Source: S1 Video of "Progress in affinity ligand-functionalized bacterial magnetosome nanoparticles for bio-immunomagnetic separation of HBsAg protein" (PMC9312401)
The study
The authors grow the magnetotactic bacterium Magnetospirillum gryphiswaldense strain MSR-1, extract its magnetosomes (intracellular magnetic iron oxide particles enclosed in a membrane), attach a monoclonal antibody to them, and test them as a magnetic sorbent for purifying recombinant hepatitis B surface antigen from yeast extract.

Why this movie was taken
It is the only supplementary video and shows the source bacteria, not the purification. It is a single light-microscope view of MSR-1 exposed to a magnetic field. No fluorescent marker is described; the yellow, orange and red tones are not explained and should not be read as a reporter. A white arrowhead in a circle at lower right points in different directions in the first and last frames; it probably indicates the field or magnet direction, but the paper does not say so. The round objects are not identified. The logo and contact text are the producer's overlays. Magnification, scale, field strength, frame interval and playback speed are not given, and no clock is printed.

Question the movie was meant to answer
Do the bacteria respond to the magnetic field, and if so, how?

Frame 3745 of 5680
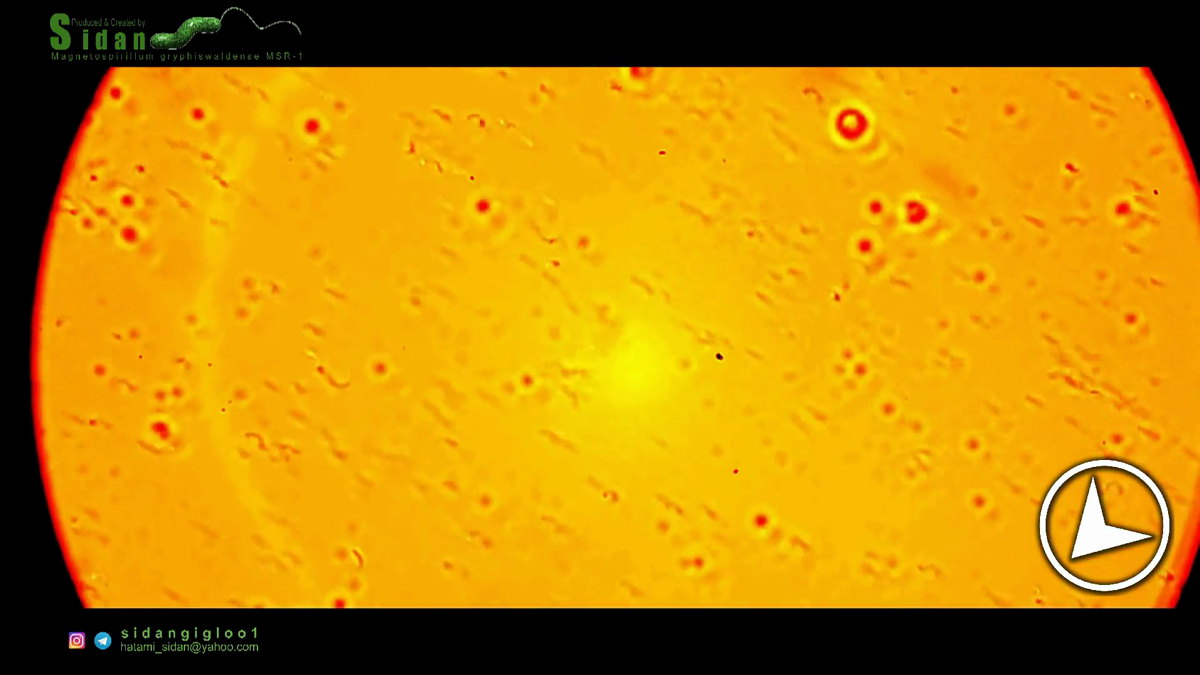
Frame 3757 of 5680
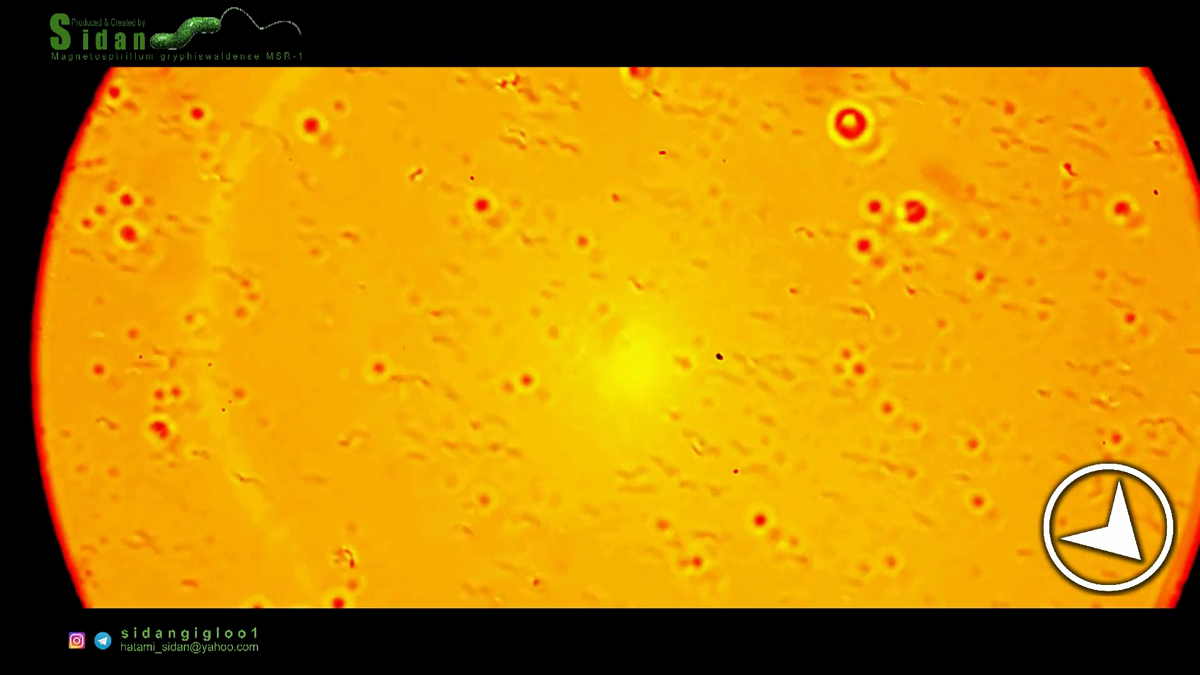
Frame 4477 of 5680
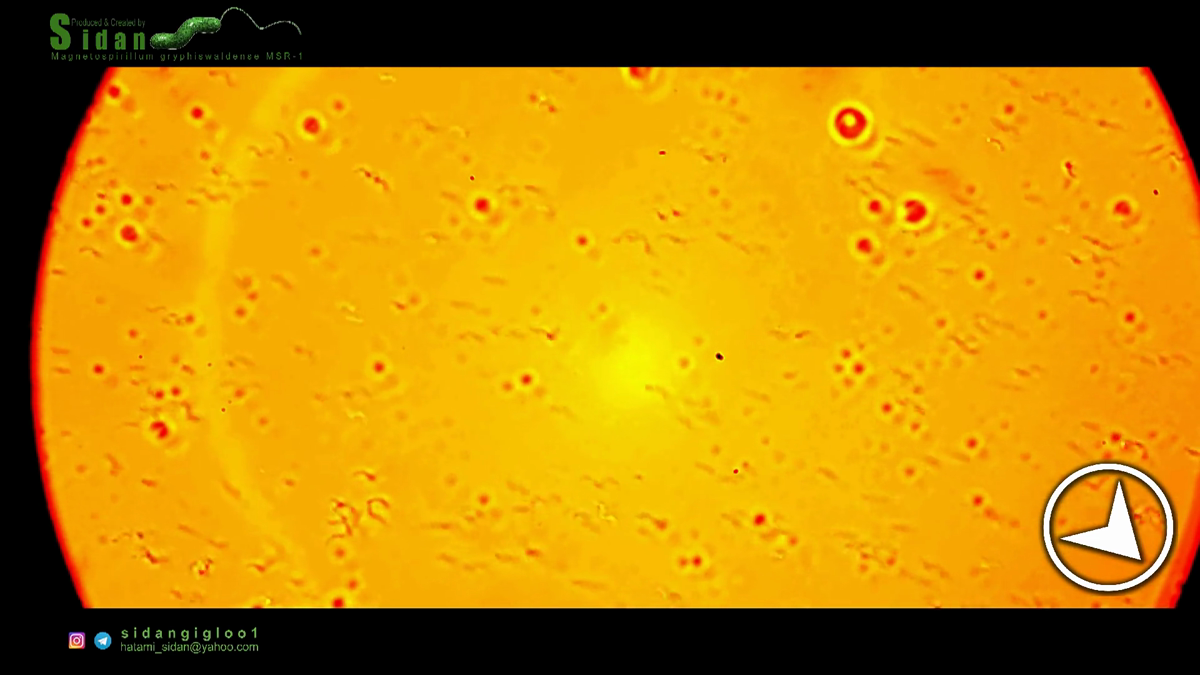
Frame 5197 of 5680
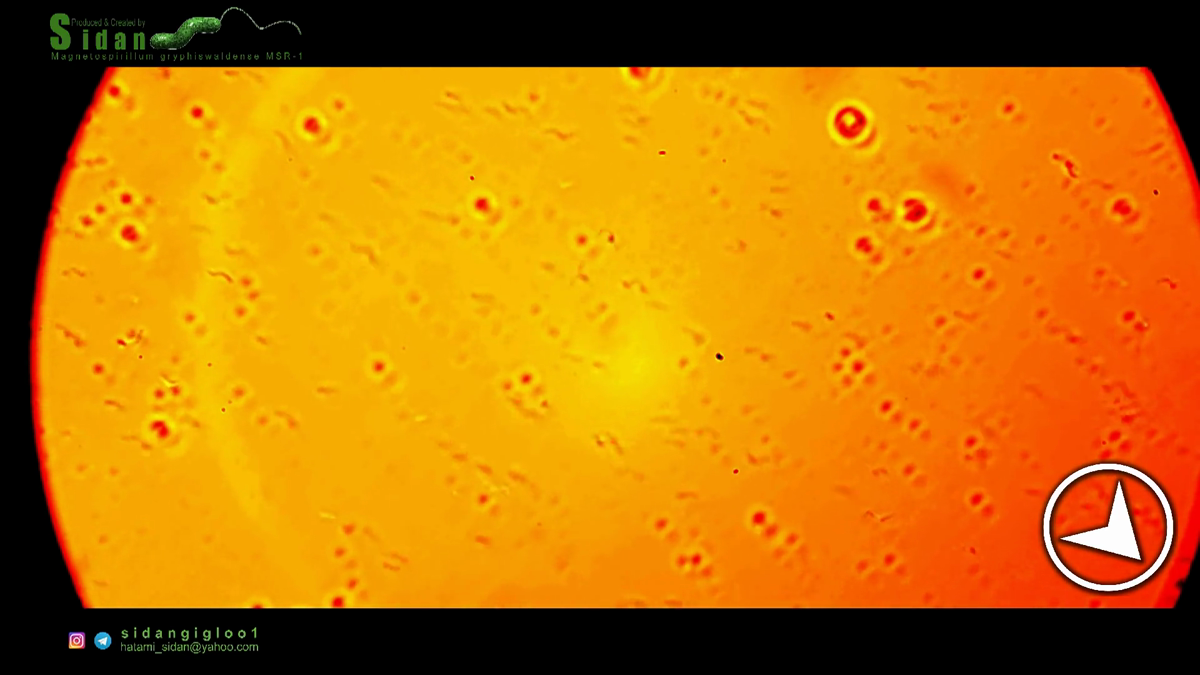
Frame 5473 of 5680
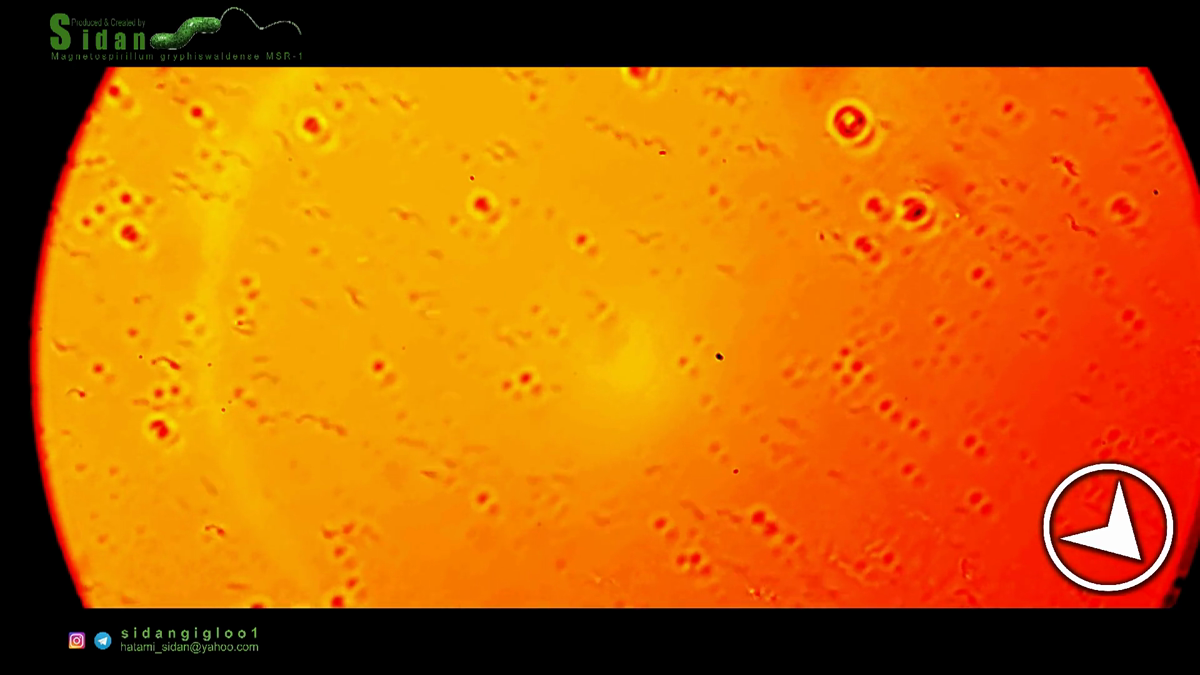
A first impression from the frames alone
A multicellular tangle swims as a unit, slower than single cells and off their axis. Seen: kinked cells gather at lower left (4379-4703), then one clump crosses past several round bodies at about one cell length per ten frames, against two to three for free cells. It runs nearly level while its neighbours keep a slope of about 17 degrees. Established: a swimmer's path depends on the sum of thrusts, drag and magnetic moments. Inference: tangling may leave the clump's net moment at an angle to its net thrust, so it can be field-aligned and still travel obliquely. Surface or shape effects could deflect it too. The bond between cells is unknown (adhesion, chain attraction or entangled flagella).

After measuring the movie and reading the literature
Swimming bacterial clump veers like single cells
One knot of magnetic bacteria breaks away and moves as a single body at about a third to a half of typical single-cell speed, but its sideways angle is not special, because many tracked single cells in the same movie also travel 10-20 degrees off the average direction in which cells point.

What could not be tested comes first: there is no field-off period, no non-motile or non-magnetic cell, no depth reading and only every tenth frame. Cause and bond are therefore untested.

A knot of bacteria does move as one object. From about frame 4171 a tangle of bent cells sits at lower left; at 4741 one compact clump leaves it and reaches the arrow overlay by 4971. The stage is still. The clump changes outline while staying compact, weaves by about 20 px, hesitates at a round body and then speeds up. Its mean heading is level, while cell bodies around it slope by 18-20 degrees. Its median step is 32 px per ten frames, against 74-77 for trackable single cells, whose slow tail it overlaps.

The inference from the path is not supported. It needs neighbours that swim where they point. Of 33 single-cell tracks in the arrow-left and arrow-right scenes, 31 head 7 degrees or more away from the mean body axis, 22 to one side and 11 to the other. In the clump's own scene 26 of 28 do, though 2-8 chance tracks are expected there. The clump's angle lies inside that spread. A second clump, under the opposite arrow, went the opposite way, 12-14 degrees off axis, and a small group about 20 degrees off, all to one side. Three cases cannot exclude a tangle-specific misalignment.

Evidence against a broader reading: bodies tilt toward their side of travel (r = 0.47). Against each cell's own axis only 16 tracks can be scored; 13 keep the sign, but 6 are within 7 degrees. Contrast and sharpness, rough guides to depth, do not separate the two sides in the cleaner scenes and do so only in the noisier one. The steep-axis scene shows no median veer and is too noisy to test. A wall cause remains a guess.

The simplest account is motile cells that stick or tangle, swim off with extra drag and veer as single cells do. Bulk flow fits poorly; magnetic pulling cannot be excluded.

The source paper mentions the video only in its caption; Figs 1 and 2 and the supplement do not treat motility. The nearest paper opened describes wall and magnetic torques competing in single MSR-1 cells. Others cover walls, collision-made E. coli aggregates and theory of magnetic swimmer clusters. What is left is two clear cases of an MSR-1 clump travelling as a unit: ordinary in kind and of modest interest. The useful next test is full-rate imaging focused at each glass surface.

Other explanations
1. Net moment of the tangle at an angle to its net thrust (first reader): not excluded, but unnecessary. 3 of 3 measured groups deviate to the same side by 12-21 deg, where random tangles should scatter; 3 is too few to decide, and same-side agreement by chance is 1 in 4. 15-20%.
2. Passive flow: unlikely; small groups in the same scene move at 15-26 px per 10 frames, singles at about 74, on both sides of the axis. The whole-field correlation found no drift peak but also missed the swimmers, so it does not count. 5%.
3. Magnetic pulling in a gradient: reversal with the arrow fits this as well as swimming; a dark compact body also moved roughly along the cell axis at about 37 px per 10 frames (2801-2891) and could be a cell or a pulled particle. 8-10%.
4. Overlapping unrelated cells: rejected; compact over 20 sampled frames.
5. Display or stage artefact: rejected for the clump.
6. Single-cell angle groups made by track selection or by pooled body axis: partly alive; bodies tilt toward the travel side (r=0.47) and own-axis slip rests on 16 tracks.

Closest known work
PMC9365388 (opened, passages), nearest: MSR-1 single cells in 10-um-high traps, motion set by wall torque against magnetic torque. Same species and same competition; curved side walls, no clumps, no fixed angle to the body axis in the passages read.
PMC6817740 (opened, passages): MSR-1 in a 5-um channel; discusses wall effects and cells stuck to the wall by a flagellum that stay field-aligned. Differs: single cells.
PMC6356978 (opened, passages): simulated swimmers near a wall curve or go straight. Differs: no field-held angle.
PMC5121419 (opened, passages): simulated fission and fusion of magnetic microswimmer clusters, proposed as testable in magnetotactic bacteria. Closest to clumps; theory only.
PMC5056481 (opened, passages): E. coli seeding aggregates form by random collisions of motile cells. Same kind of clumping; different species.
PMC11480751, PMC12440351 (openings only): obligate multicellular magnetotactic colonies.
Left as new: an observed MSR-1 clump travelling as a unit, 2 clear cases, not found in these title and abstract searches.

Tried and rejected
Whole-field correlation for drift: no peak, but it misses the swimmers too. First batch scripts returned nothing and were redone. Four-frame links in the clump window: 5 against 3 in the shuffled null, too weak. A pooled heading first suggested a one-sided veer; longer tracks showed two sides. Five shuffled nulls: 0 each for the arrow-left scene (11 tracks), 1-3 for arrow-right (23-24), 2-8 for the clump scene (28); so the earlier single null of 0 for arrow-right was too kind. The steep-axis scene (2600-3200; 8 forward tracks, 5 null, median -0.3 deg) does not show the veer in its median and is too noisy to test it. Depth proxies: no difference in two scenes, a difference in the noisy one. 2801-2891 was one compact dark body; 11-141 one U-shaped cell, travelling near the axis; 4311-4411 a mislink.

